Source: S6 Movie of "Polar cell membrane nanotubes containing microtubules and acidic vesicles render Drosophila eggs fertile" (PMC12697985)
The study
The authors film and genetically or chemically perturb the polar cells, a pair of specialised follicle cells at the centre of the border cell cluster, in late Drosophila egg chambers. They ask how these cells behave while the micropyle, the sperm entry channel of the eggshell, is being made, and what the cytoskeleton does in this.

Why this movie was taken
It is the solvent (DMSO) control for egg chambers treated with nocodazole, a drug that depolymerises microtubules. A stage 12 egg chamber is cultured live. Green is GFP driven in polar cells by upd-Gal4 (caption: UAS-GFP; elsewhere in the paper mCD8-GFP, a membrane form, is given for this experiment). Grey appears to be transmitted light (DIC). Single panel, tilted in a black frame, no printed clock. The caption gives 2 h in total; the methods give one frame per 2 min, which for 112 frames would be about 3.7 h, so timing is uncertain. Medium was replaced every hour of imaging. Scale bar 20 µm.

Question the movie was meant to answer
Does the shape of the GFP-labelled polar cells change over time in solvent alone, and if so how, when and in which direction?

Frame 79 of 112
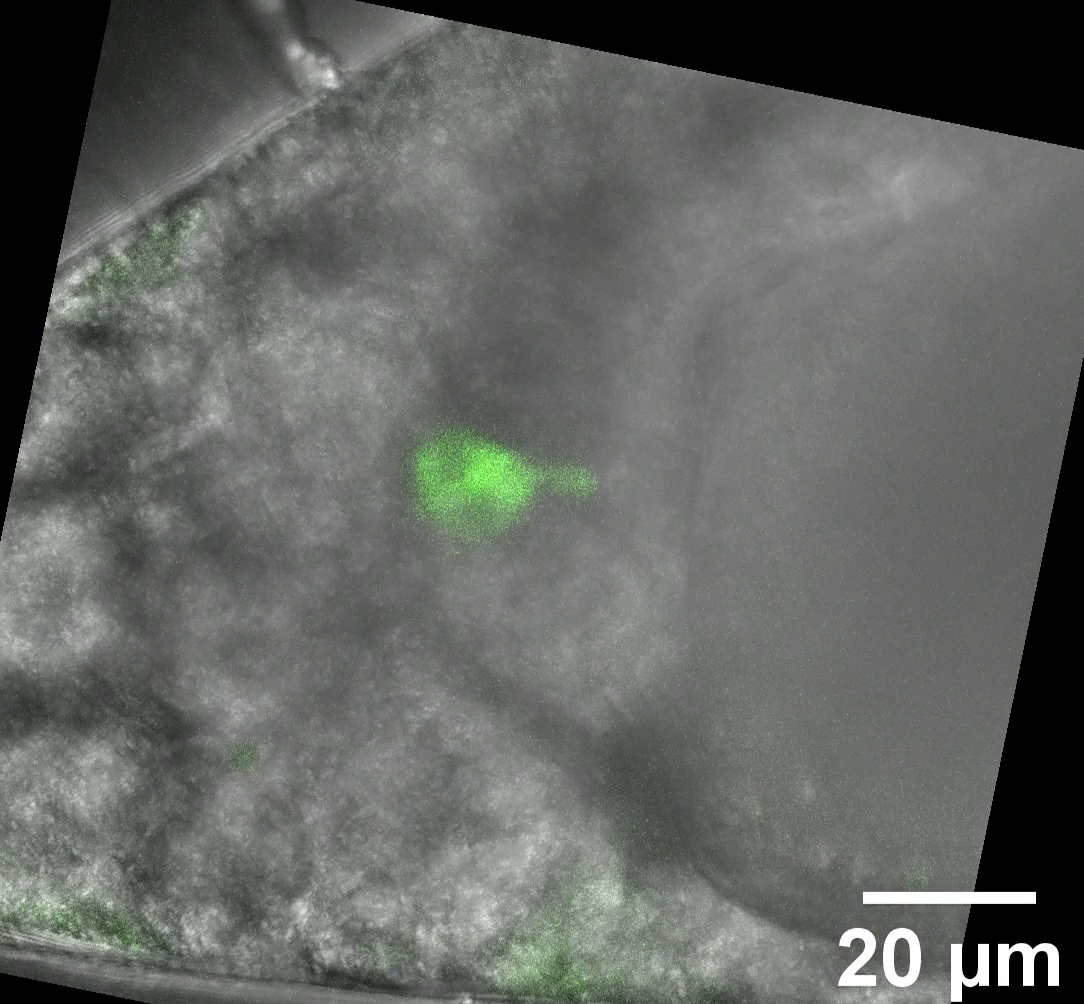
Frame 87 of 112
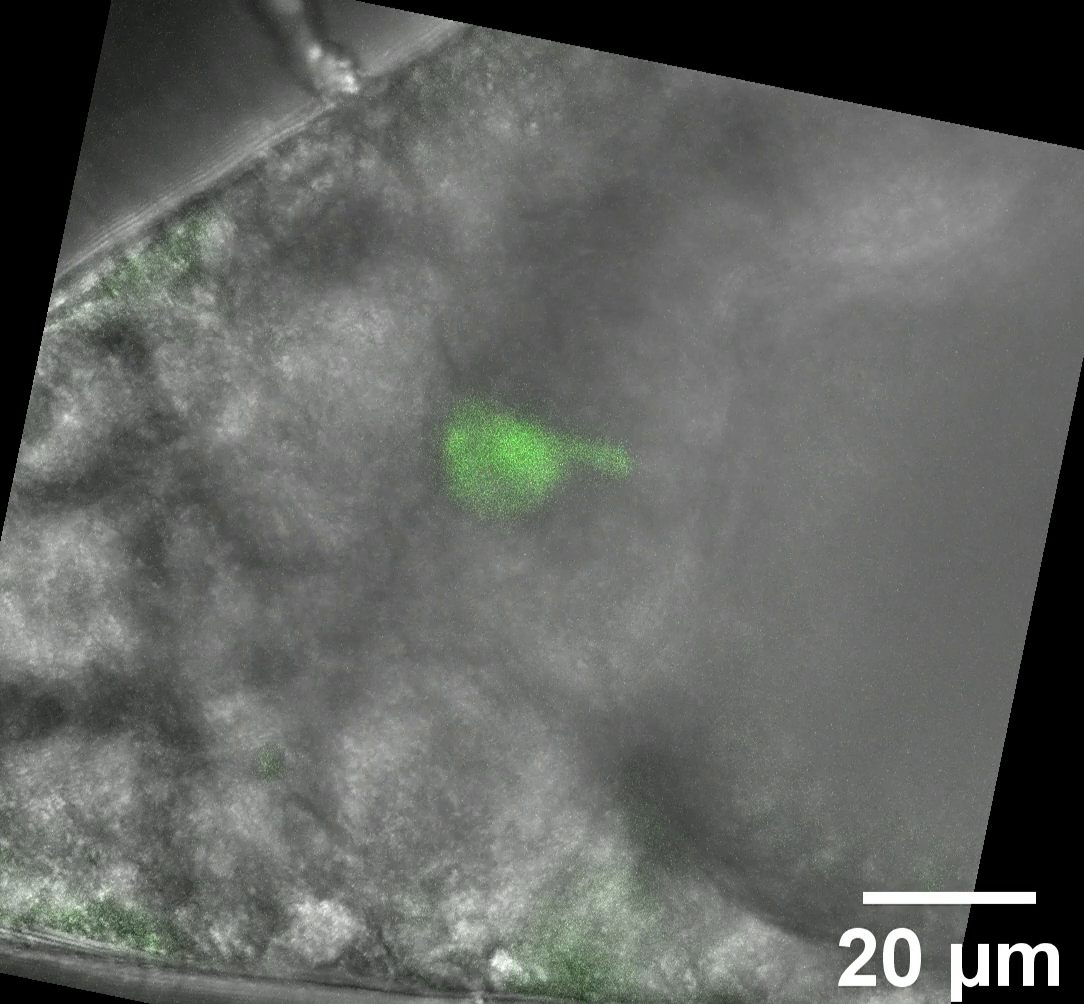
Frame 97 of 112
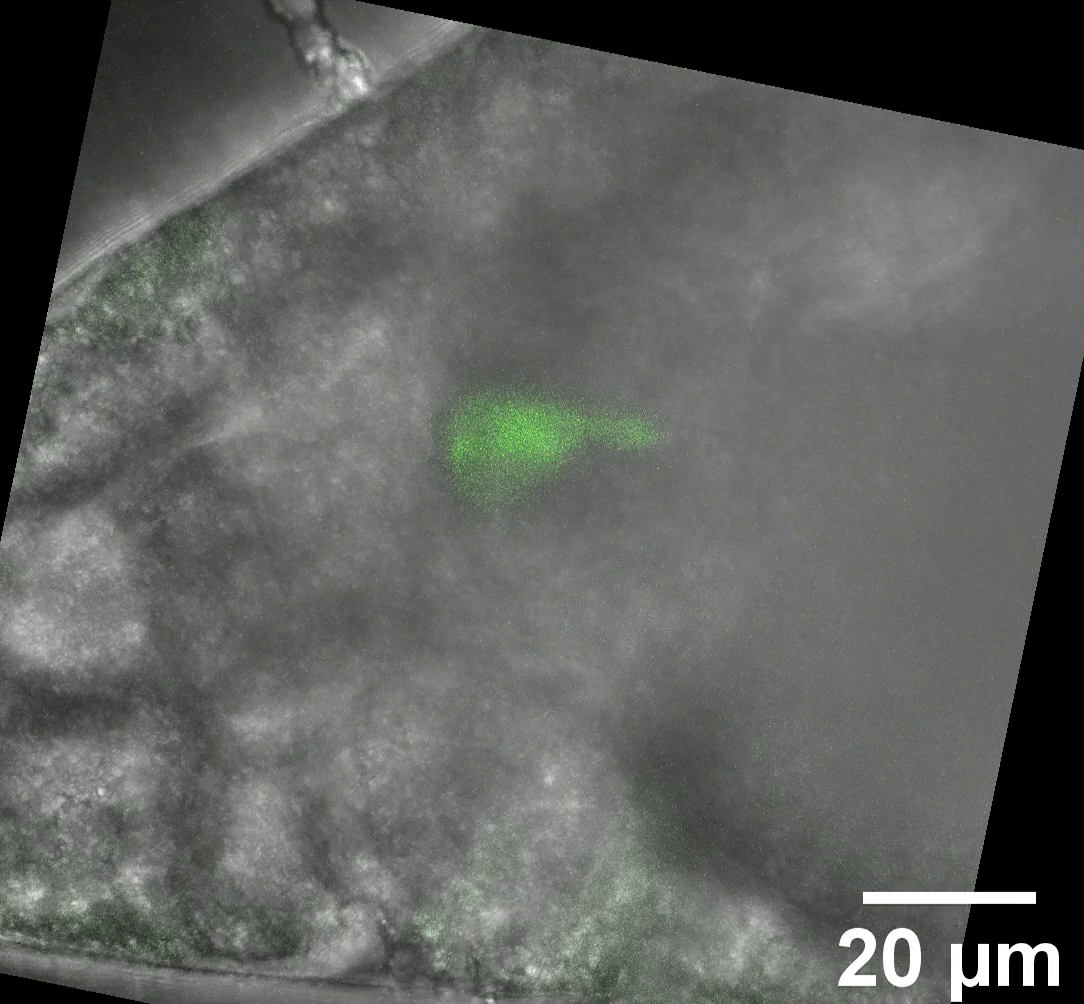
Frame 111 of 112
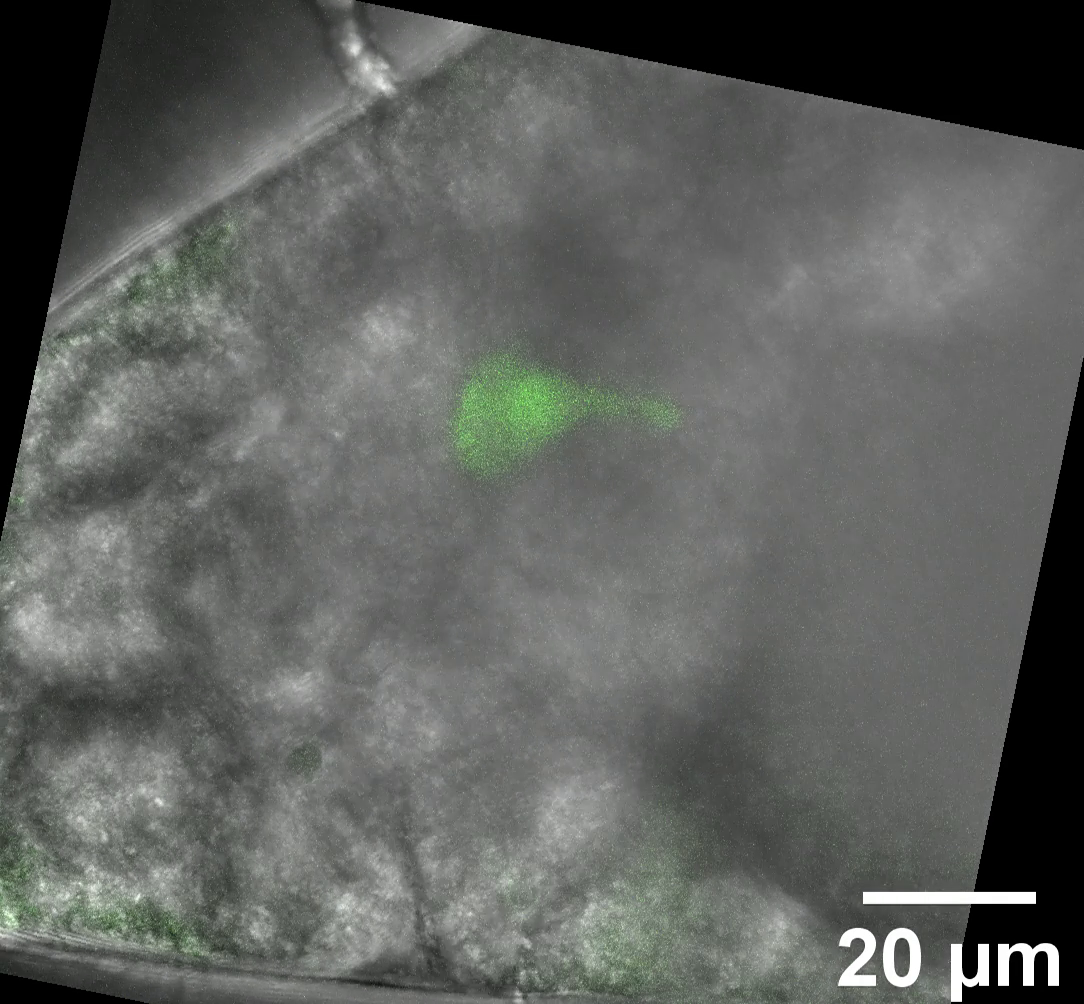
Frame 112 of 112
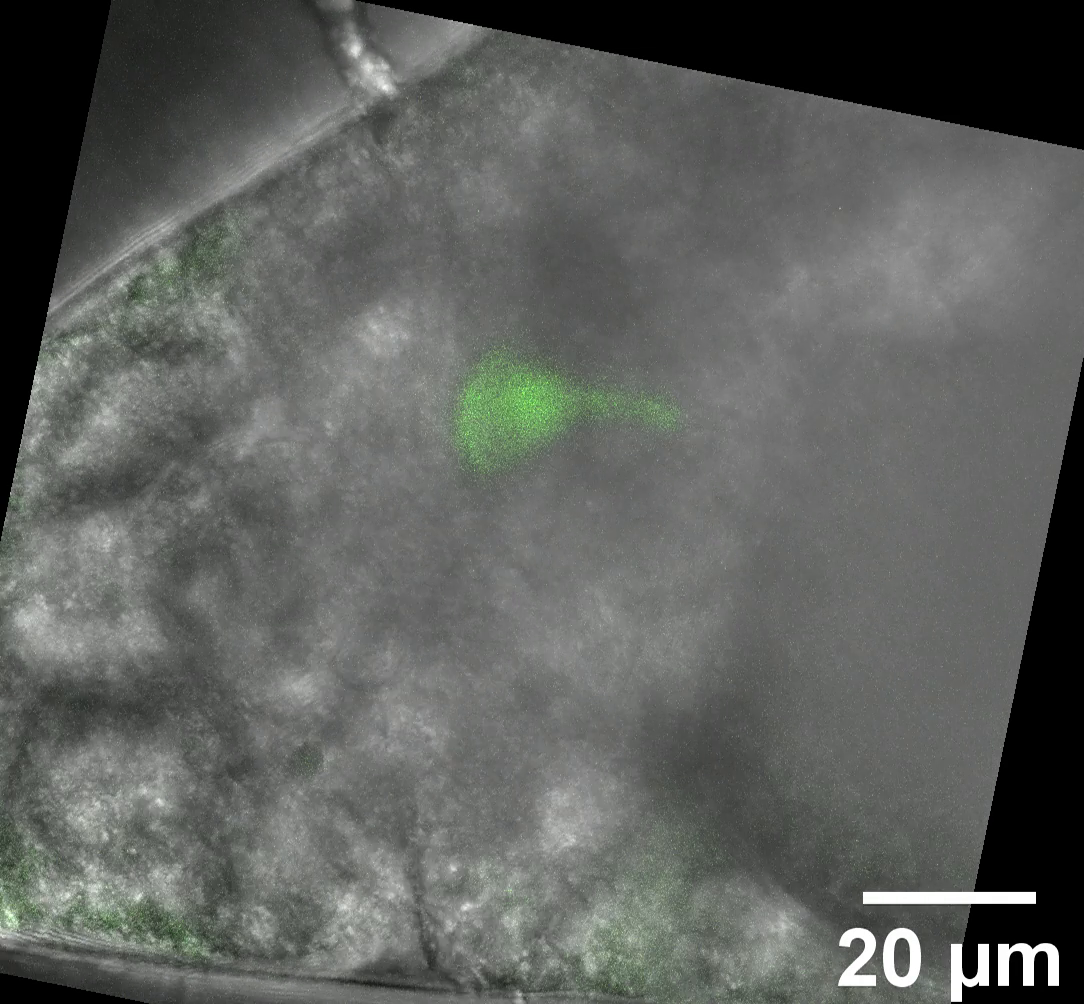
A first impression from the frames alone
Late lengthening occurs as the tip moves with the oocyte side and the rear lags, as if the process were towed. Seen: from about frame 84 the tip advances while the rear increasingly lags, and the pair goes from about 21 to 26.5 µm. Tissue around it moves toward the oocyte as well, and the tip-to-oocyte gap stayed near 10–11 µm for as long as the boundary could be seen. Inference: the tip may be anchored to matrix or cells at the oocyte front and the process drawn out mechanically, with growth or microtubules needed to yield or to resist. A microtubule drug could then change extension by altering stiffness rather than by blocking outgrowth.

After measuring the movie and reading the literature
Cell process lengthens both ways; towing unsupported
In one filmed fly egg chamber the thin process of the polar cells lengthens by about 5 µm late in the film, its tip moving ahead of the tissue beside it while the cell bodies fall behind, and the films give little support to the idea that the egg cell drags the tip along.

No test of force exists here: the film shows one plane, with no cutting and no label on neighbouring cells. What follows is motion only.

Polar cells send a thin process toward the oocyte while the sperm channel forms. The first reader saw it lengthen late in this solvent control, with the tip travelling with the oocyte side and the bodies lagging, and proposed towing.

The lengthening is there. From frame 85 to 112 the labelled pair goes from 21.4 to 26.2 µm; the shaft grows from 6.7 to 11.4 µm and the body hardly changes. GFP dims and focus shifts, so tilt may contribute.

The chamber also drifts, by about 4.5 µm at its edge, so motion must be judged against tissue. Along the cell axis the tip moves +7.1 µm, tissue beside it +4.7 and tissue ahead +6.2; the rear moves +1.8 against +3.5 to +3.8 around it. Tissue ahead keeps pace with the tip within error, though a second analysis gave it a smaller motion. The claimed constant gap holds mainly before frame 80; afterwards the oocyte edge is too blurred.

Towing predicts that the tip never outruns the tissue ahead, and that lengthening needs stretch. In S2 the pair goes from 22.4 to 30.7 µm and the tip outruns flanking and leading tissue. In frames 40-68 of this movie the pair lengthens 1.5 µm without detectable stretch. In S10 the gap narrows from 13.9 to 11.5 µm as the pair lengthens, by one edge measure. The source paper adds that detached clusters in zpg RNAi still make long processes aimed at the micropyle, although contact with other cells ahead is not excluded.

Some results go against simple tip outgrowth. Across four tracked intervals in three movies the tip beat its flank in two and the tissue ahead in two; in S7, with low-dose nocodazole, it fell behind tissue ahead. In S2 more of the lengthening came from the rear, partly as one cell spread out behind the other. In S8, at high dose, the pair lengthened rearward with the tip almost still on screen, so pair length is not process length.

I therefore favour two-ended extension (about 60%), seen in 2 of 2 strongly lengthening tracked intervals, with the cause of each end untested; towing is about 10%. The paper reports and plots lengthening but I found no tissue-frame tracking. Carried tips are established in worm dendrites and receding bodies in fish axons, so only the split between tip and rear is new, in two egg chambers.

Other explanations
A. Towing by the oocyte front or matrix (about 10%). For: tissue ahead matches the tip in S6 late; gap roughly steady in S6 before frame 80 and in S3 frames 18-26 (edge 44-48 px, though the pair grows only 15.5 to 16.0 µm). Against: S2 tip outruns tissue ahead; S10 gap narrows during growth; lengthening without detectable stretch in S6 40-68; zpg RNAi. In S7 tissue stretches 1.85 µm while the pair stays 16.6 to 16.8 µm, weak because of the drug.

B. Retrograde extension as the main cause: tip held, bodies displaced toward the nurse cells (about 20%). For: rear falls behind the tissue behind it, outside the interval, in 3 of 4 intervals (S6 late, S2, S7), not in S6 40-68. Against: S7 shows rear slip without lengthening; in S2 and S8 the rear shift includes rearrangement of the pair; the S2 tip also advances.

C. Optical artefact: tilt, focus or threshold (about 10%). For: GFP dims, oocyte edge blurs. Against: body length constant while shaft grows, two thresholds agree, S2 and the paper's pooled curve also lengthen.

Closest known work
Nearest: PMC6400498 (opened), worm amphid dendrites: tips attach to migrating epidermis and are carried; blocking epidermal migration abolishes extension. Same idea; differs in having attachment molecules and perturbation.

PMC12697985, the source (opened): same process and lengthening; no tissue frame, but its zpg result argues against a need for contact.

PMC5561127 (opened), zebrafish olfactory axons: bodies move passively away from anchored tips. Same kind of lagging body; differs in cell type and laser tests.

PMC10112906 (abstract opening only): live imaging of centripetal migration.

Left as new: only the split of polar cell lengthening into tip advance and rear recession against tissue, in 2 egg chambers.

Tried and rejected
My first draft called the S10 gap nearly constant; the same numbers show the bright edge approaching the tip, 52 to 43 px, so that was withdrawn. Automatic boundary detection after frame 80 in S6: too blurred. Dark-minimum and gradient readings of the gap in S10 jump between structures (gradient 14-48 px in usable frames), so the S10 gap rests on one bright-edge reading; frames 14, 16, 18 and 20 lost part of the shaft. First coarse tracking gave missing values. The image-axis fit gave strain 0.033 (0.019-0.048), weaker than the cell-axis result. A larger tracking run returned nothing, so S3, S8 and S10 tissue flow was not measured. S4, S5, S9 and S11 were not opened (limit of five). Minutes are not used because caption and Methods disagree.

